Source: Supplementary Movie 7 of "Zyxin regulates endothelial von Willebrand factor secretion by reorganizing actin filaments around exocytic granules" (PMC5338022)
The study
The authors ask whether the focal adhesion protein zyxin plays a part in the secretion of von Willebrand factor from Weibel–Palade bodies (WPBs, the secretory granules of endothelial cells), and what cortical actin does around these granules.

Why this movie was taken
It follows one individual WPB in a live human umbilical vein endothelial cell (HUVEC) expressing an shRNA against zyxin. The caption does not name the stimulus; the related figure uses forskolin (raises cAMP), with imaging from about 5 min after stimulation. High NA TIRF-SIM shows only the region close to the plasma membrane. Left: GFP-Lifeact (actin filaments), grey. Middle: mCherry-PSL-lum (luminal part of P-selectin, marks WPBs), grey. Right: merge, Lifeact green, PSL-lum magenta. One frame every 3 s; the printed clock runs 00:00 to 03:51 (min:s) and is not time since stimulation. Scale bar 0.5 µm.

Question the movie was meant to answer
In a cell with zyxin knocked down, what happens to the WPB and its marker over time, and what, if anything, does the nearby actin do?

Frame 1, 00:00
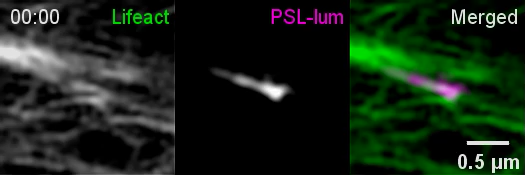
This endothelial cell keeps von Willebrand factor (VWF) in Weibel–Palade bodies, where the protein is packed as parallel tubules that give the granule its rod shape. When the cell is stimulated, a granule docks and fuses with the plasma membrane; the lumen then opens to neutral medium and VWF unfurls into strings that capture platelets. Cortical actin can restrain or anchor granules before fusion. In other work, an actomyosin coat assembles on some fused granules and helps squeeze VWF out; with cAMP-raising stimuli, a zyxin-positive actin network has been reported around granules even before fusion (PMC8717947). Zyxin binds α-actinin and VASP and supports actin assembly at stressed filaments, so its knockdown tests whether the cell can still build such a framework and empty the granule.

At this moment the granule appears to be still loaded and unexpelled: PSL-lum fills a continuous rod about 1 µm long, as expected if the VWF tubules are still packed. One end is wider and brighter, either because it holds more marker or because it lies nearer the membrane, where TIRF excites more strongly. The granule runs roughly parallel to a thick actin bundle, probably a stress fibre, and sits within a finer cortical mesh. Lifeact overlaps parts of the rod but forms no distinct ring around it. A single frame cannot show whether this granule is docked, tethered to those filaments or committed to fuse.

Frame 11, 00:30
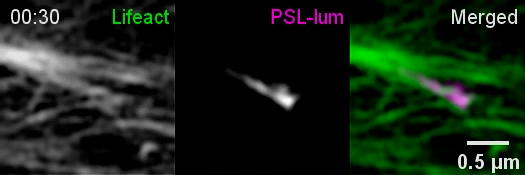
The granule is still holding its cargo: half a minute on, PSL-lum fills a rod nearly 1 µm long, with no abrupt rounding or loss of marker to suggest that it has fused and let its VWF unfurl. It is not completely still, though. Its thin tail fades and draws in by roughly 0.2 µm, while the bright end tilts slightly away from the thick actin bundle by 00:30. The granule probably pivots and slides a little within the cortex, with the tail perhaps rising out of the TIRF field. The bright end looks forked at 00:06 and 00:24 but compact in between, so I would not read this as a fusion pore or a tubule; movement during SIM acquisition could produce it.

The fine actin mesh rearranges around the rod, but no Lifeact coat forms on it. A small curved actin structure brightens over 0.5 µm away, with no PSL-lum at its centre, so it is not acting on this granule; it may be an endocytic site.

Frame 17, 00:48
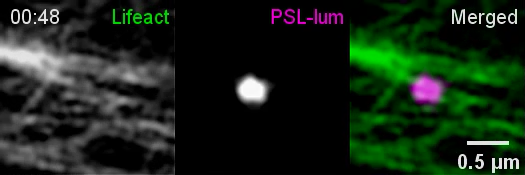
The granule has most likely just opened a fusion pore in the plasma membrane. Until 00:45 it is still a rod just over 0.9 µm long; by 00:48 PSL-lum is a single, brighter body about 0.4 µm across, centred about 0.3 µm from the former tail tip and 0.6 µm from the wide end. In other work, opening of the lumen to neutral medium makes packed VWF tubules lose their order and the rod collapses into a swollen spheroid in a fraction of a second (PMC4169479), which fits a change within one 3 s interval. A rod swinging end-on would also look compact and bright, but no wider than before; this body is about twice the rod's width. A rise in luminal pH alone can round these granules too, so rounding does not prove a pore. mCherry is fairly insensitive to pH, so the brightening probably comes from marker gathering close to the membrane.

No Lifeact ring surrounds the rounded granule yet. Such structures have been reported both after fusion and, with cAMP-raising stimuli, before it (PMC8717947), so their absence does not date the pore. The marker is retained for now, so rounding is not yet expulsion. The forked end recurs through 00:45, so it was probably a real bulge rather than motion, as I suggested.

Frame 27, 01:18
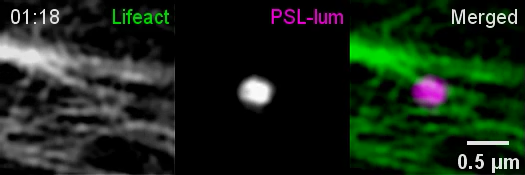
The rounded granule has not emptied: for 30 s after rounding, PSL-lum stays equally bright in one compact body about 0.4 µm across, in nearly the same place. A rod merely swinging end-on would probably have tipped back or drifted, so this persistence strengthens the case for fusion, though it does not prove it. The luminal domain of P-selectin binds VWF in other work, so its retention suggests that disordered VWF is still held inside, behind a pore too narrow, or with too little force, to let it out. In a granule from the same study filmed without the knockdown, PSL-lum fell to about a quarter within 10 s of rounding while a Lifeact ring formed around it; neither happens here.

Lifeact still shows no closed ring around the granule. Filaments splaying from the thick bundle touch one side, but similar strands were there at 00:48 and the mesh keeps remodelling, so they look like existing cortex rather than a new coat. That fits impaired framework assembly after zyxin loss, but not every fused granule recruits a ring even in normal cells: about 15–65% do, depending on the stimulus (PMC6166140).

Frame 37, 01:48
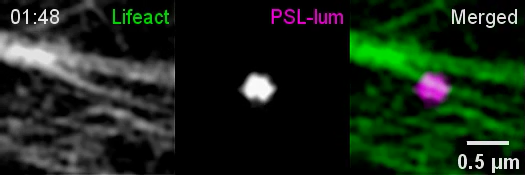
The rounded granule remains stalled: a full minute after rounding, it still holds its PSL-lum, undimmed, in a compact body about 0.4 µm across, in almost the same place. VWF, which is not labelled here, is probably still held inside with the marker. Small changes in the granule's outline come and go between frames and do not suggest that it is being squeezed.

The nearby cortex does reorganise. Strands splaying from the thick bundle resolve by 01:39–01:48 into a thin, nearly straight cable that crosses the granule, while the mesh beside it thins. The filaments have probably been zippered together or pulled taut by crosslinkers and myosin. The cable continues past the granule without curving around it, so it looks like neighbouring cortex rather than a coat. It might tether the granule, but overlap in TIRF does not prove attachment.

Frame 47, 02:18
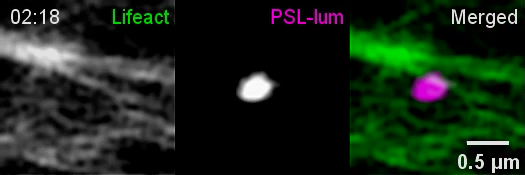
The rounded granule is still stalled 90 s after it rounded up: PSL-lum remains bright in one body about 0.4 µm across, with no stepwise loss and no net movement. Marker that stays undimmed through 90 s of imaging also argues against rapid bleaching. From 02:12 to 02:18 the granule becomes progressively more oval, with a small point on the side away from the thick bundle's brightest part. Similar points came and went earlier, so the elongation is the better sign that the granule may be starting to deform.

The cortex beside it does change. The straight cable crossing the granule is still distinct at 01:57, then weakens, and by 02:09–02:18 it is thin and overlaps PSL-lum much less; Lifeact over the granule's centre falls by more than half. Its filaments have probably disassembled, splayed apart or moved deeper than TIRF reaches. The granule did not shift or empty as the cable faded, which weakens my suggestion that the cable tethers it. Fine filaments keep turning over nearby, so actin can still remodel in this knockdown cell, yet no Lifeact coat closes around the granule.

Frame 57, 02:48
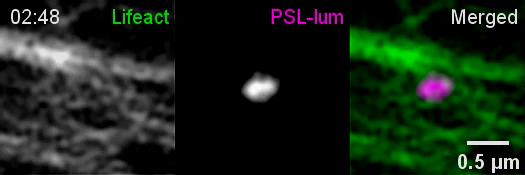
The rounded granule gives its first clear sign of change, but it is not emptying. PSL-lum is still near its earlier brightness at 02:24, falls by about a quarter by 02:30, then holds near the lower level to 02:48. The body stays a little narrower and more oval, about 0.46 by 0.35 µm, so the elongation that began at 02:12 was not just a wobble. Bleaching should be gradual and should have shown during the long plateau, so some marker has probably leaked through a pore, or the granule has moved slightly deeper in the TIRF field. The thick actin bundle does not dim in step, which argues against simple focus drift. Nothing spreads outward, as a burst of secreted cargo would.

The old cable has dissolved into a fine, shifting mesh. The granule, steady until 02:18, now wanders: it slips about 0.07 µm one way by 02:30, then about 0.1 µm back. The loss of the cable may have freed it a little, though the timing alone does not show that. Lifeact overlaps mainly the edge nearest the bundle and does not close into a ring; it recovers over the granule only after PSL-lum has fallen, so the drop shows no sign of an actin-driven squeeze.

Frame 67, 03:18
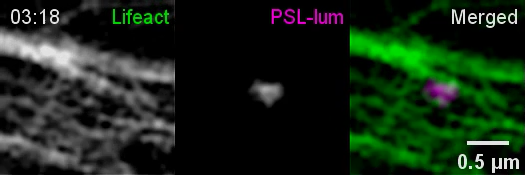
The rounded granule is becoming unstable and loses more of its signal, two and a half minutes after it rounded. PSL-lum slips to about half its plateau brightness by 02:57, rebounds at 03:09 for a single frame, then falls by 03:18 to about a third, its lowest since rounding, in a smaller, three-cornered body that has shifted nearly 0.1 µm, mostly after 03:15. The rebound reaches only the level held from 02:30 to 02:48, so the first drop has not been undone. Marker lost to the medium could not return, so the dip around 02:57 was at least partly a change in depth or shape. The earlier step and the final fall could be release through a pore or a retreat from the TIRF field. The thick actin bundle stays bright, so focus drift is unlikely.

The cortical mesh now resolves into clearer strands, one running from the bundle past the granule. Lifeact overlaps its near edge in patches, without closing into a ring, and no PSL-lum spreads outward, so passive leakage or cortical jostling explains the dimming better than squeezing by a coat.

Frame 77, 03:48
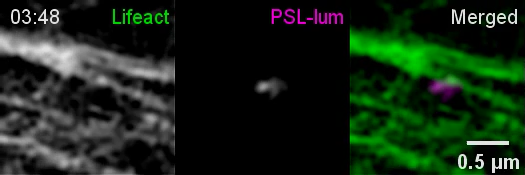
The rounded granule keeps fading slowly and without a burst, three minutes after it rounded up. After 03:18 PSL-lum does not rebound: it drifts down from about a third of the plateau brightness, rises only slightly around 03:42, then falls by 03:48 to under a fifth, its weakest level since rounding. The marker now forms a flattened body, nearly 0.4 µm long but only about 0.2 µm wide, with two uneven lobes. Passive leakage through a narrow pore would fit, but so would withdrawal from the TIRF field, which would leave only the part nearest the membrane lit; bleaching alone is unlikely after a plateau that held for over 90 s. VWF itself is not seen.

Lifeact still builds no ring. The thick bundle splits into strands, one skirting the granule's near edge, while the mesh on its other side opens up. A straight strand that strengthens from 03:24 lies well away from the granule. Actin therefore remains dynamic, and this granule's long stall and slow fading without a framework fit impaired actin-driven expulsion after zyxin loss, though one granule cannot prove it.

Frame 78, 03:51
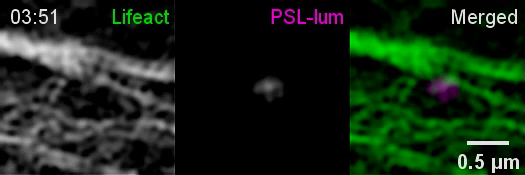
The movie ends with the rounded granule dim but still visible, just over three minutes after it rounded up. PSL-lum stays at the low level of 03:48, about a sixth of the plateau brightness, now spread more evenly through a dome-shaped body about 0.35 µm across. The flattened, two-lobed shape has not lasted even one interval, so it was probably a passing change in shape or tilt of a soft granule near the membrane. Much of the signal has gone, but this frame cannot say whether the marker leaked out or the granule moved deeper, and no spreading cloud of PSL-lum marks an expulsion.

Nearby actin keeps remodelling within 3 s: a small hairpin-like loop of Lifeact resolves about 0.4 µm from the granule's centre, with no PSL-lum inside, so it is not a coat on this granule. Only the strand from the thick bundle grazes the granule's near edge. Across the movie, this knockdown cell turns over cortical actin yet never encloses the granule, consistent with, but not proof of, expulsion stalled without zyxin-supported actin.

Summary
Endothelial cells store VWF as packed tubules in rod-shaped WPBs. When the lumen opens, VWF loses its packing and the granule rounds; in other work, actomyosin structures around some granules help expel the cargo. Here, in a zyxin-knockdown HUVEC, the granule stays rod-shaped until 00:45, pivoting slightly while its tail fades and returns. At 00:48 PSL-lum is suddenly a brighter body about 0.4 µm across and twice the rod's width, most likely because a fusion pore has opened. The granule then stalls for about 95 s, holding its marker undimmed at almost the same place. PSL-lum drops by about a quarter between 02:24 and 02:30, dips further by 02:57, rebounds for one frame at 03:09 without regaining the plateau, then falls to about a third by 03:18 and a sixth by 03:51. That decline may be slow leakage or retreat from the TIRF field; the long plateau makes bleaching an unlikely sole cause. Meanwhile cortical actin keeps remodelling: a cable forms across the granule by 01:48 and fades by 02:18, and strands graze its edge, but Lifeact never encloses it.

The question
The movie answers this partly. For this one granule, the description is clear: it rounds at 00:48, keeps PSL-lum through 02:24, fades in steps and never shows a burst. Lifeact strands overlap or touch it, but no ring forms. In the study's granule filmed without the knockdown (Supplementary Movie 3), Lifeact around the granule rises about threefold within 6 s of rounding, PSL-lum falls to about a quarter within 10 s, and about a minute later PSL-lum reappears as a spreading patch. Nothing comparable happens here, which fits a need for zyxin in building the actin framework that drives expulsion. It does not prove it: this compares single granules, there is no rescue, some normal granules also lack rings (PMC6166140), VWF is unlabelled, and rounding is not proof of fusion; with cAMP-raising stimuli the framework is reported to form before fusion (PMC8717947). TIRF could also miss actin on the granule's deeper side.

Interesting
First, the rod collapses within one 3 s interval to a body centred about 0.3 µm from its former tail tip and 0.6 µm from its wide end. WPBs usually fuse at a tip and collapse toward it (PMC9167223), so the pore may have opened at the tail. I am moderately sure of the position, unsure of the cause. Faster imaging with a pH-sensitive luminal marker could locate the pore.

Second, PSL-lum dims in steps with one brief rebound. In the granule without the knockdown, dimmed marker later reappears in a burst, so dimming in TIRF is not the same as release. This granule may be slowly leaking, sinking or resealing after a transient fusion; resealing is a guess. Alternating TIRF with widefield, plus an extracellular dye and pH steps, would separate these.

Third, the cable fades by 02:18, and within about 10 s PSL-lum begins to fall and the granule wanders by about 0.1 µm. The cable may have helped hold it against the membrane, or the timing may be chance. I have low confidence. Local laser cutting of filaments, or acute actin depolymerisation after rounding, would test this.

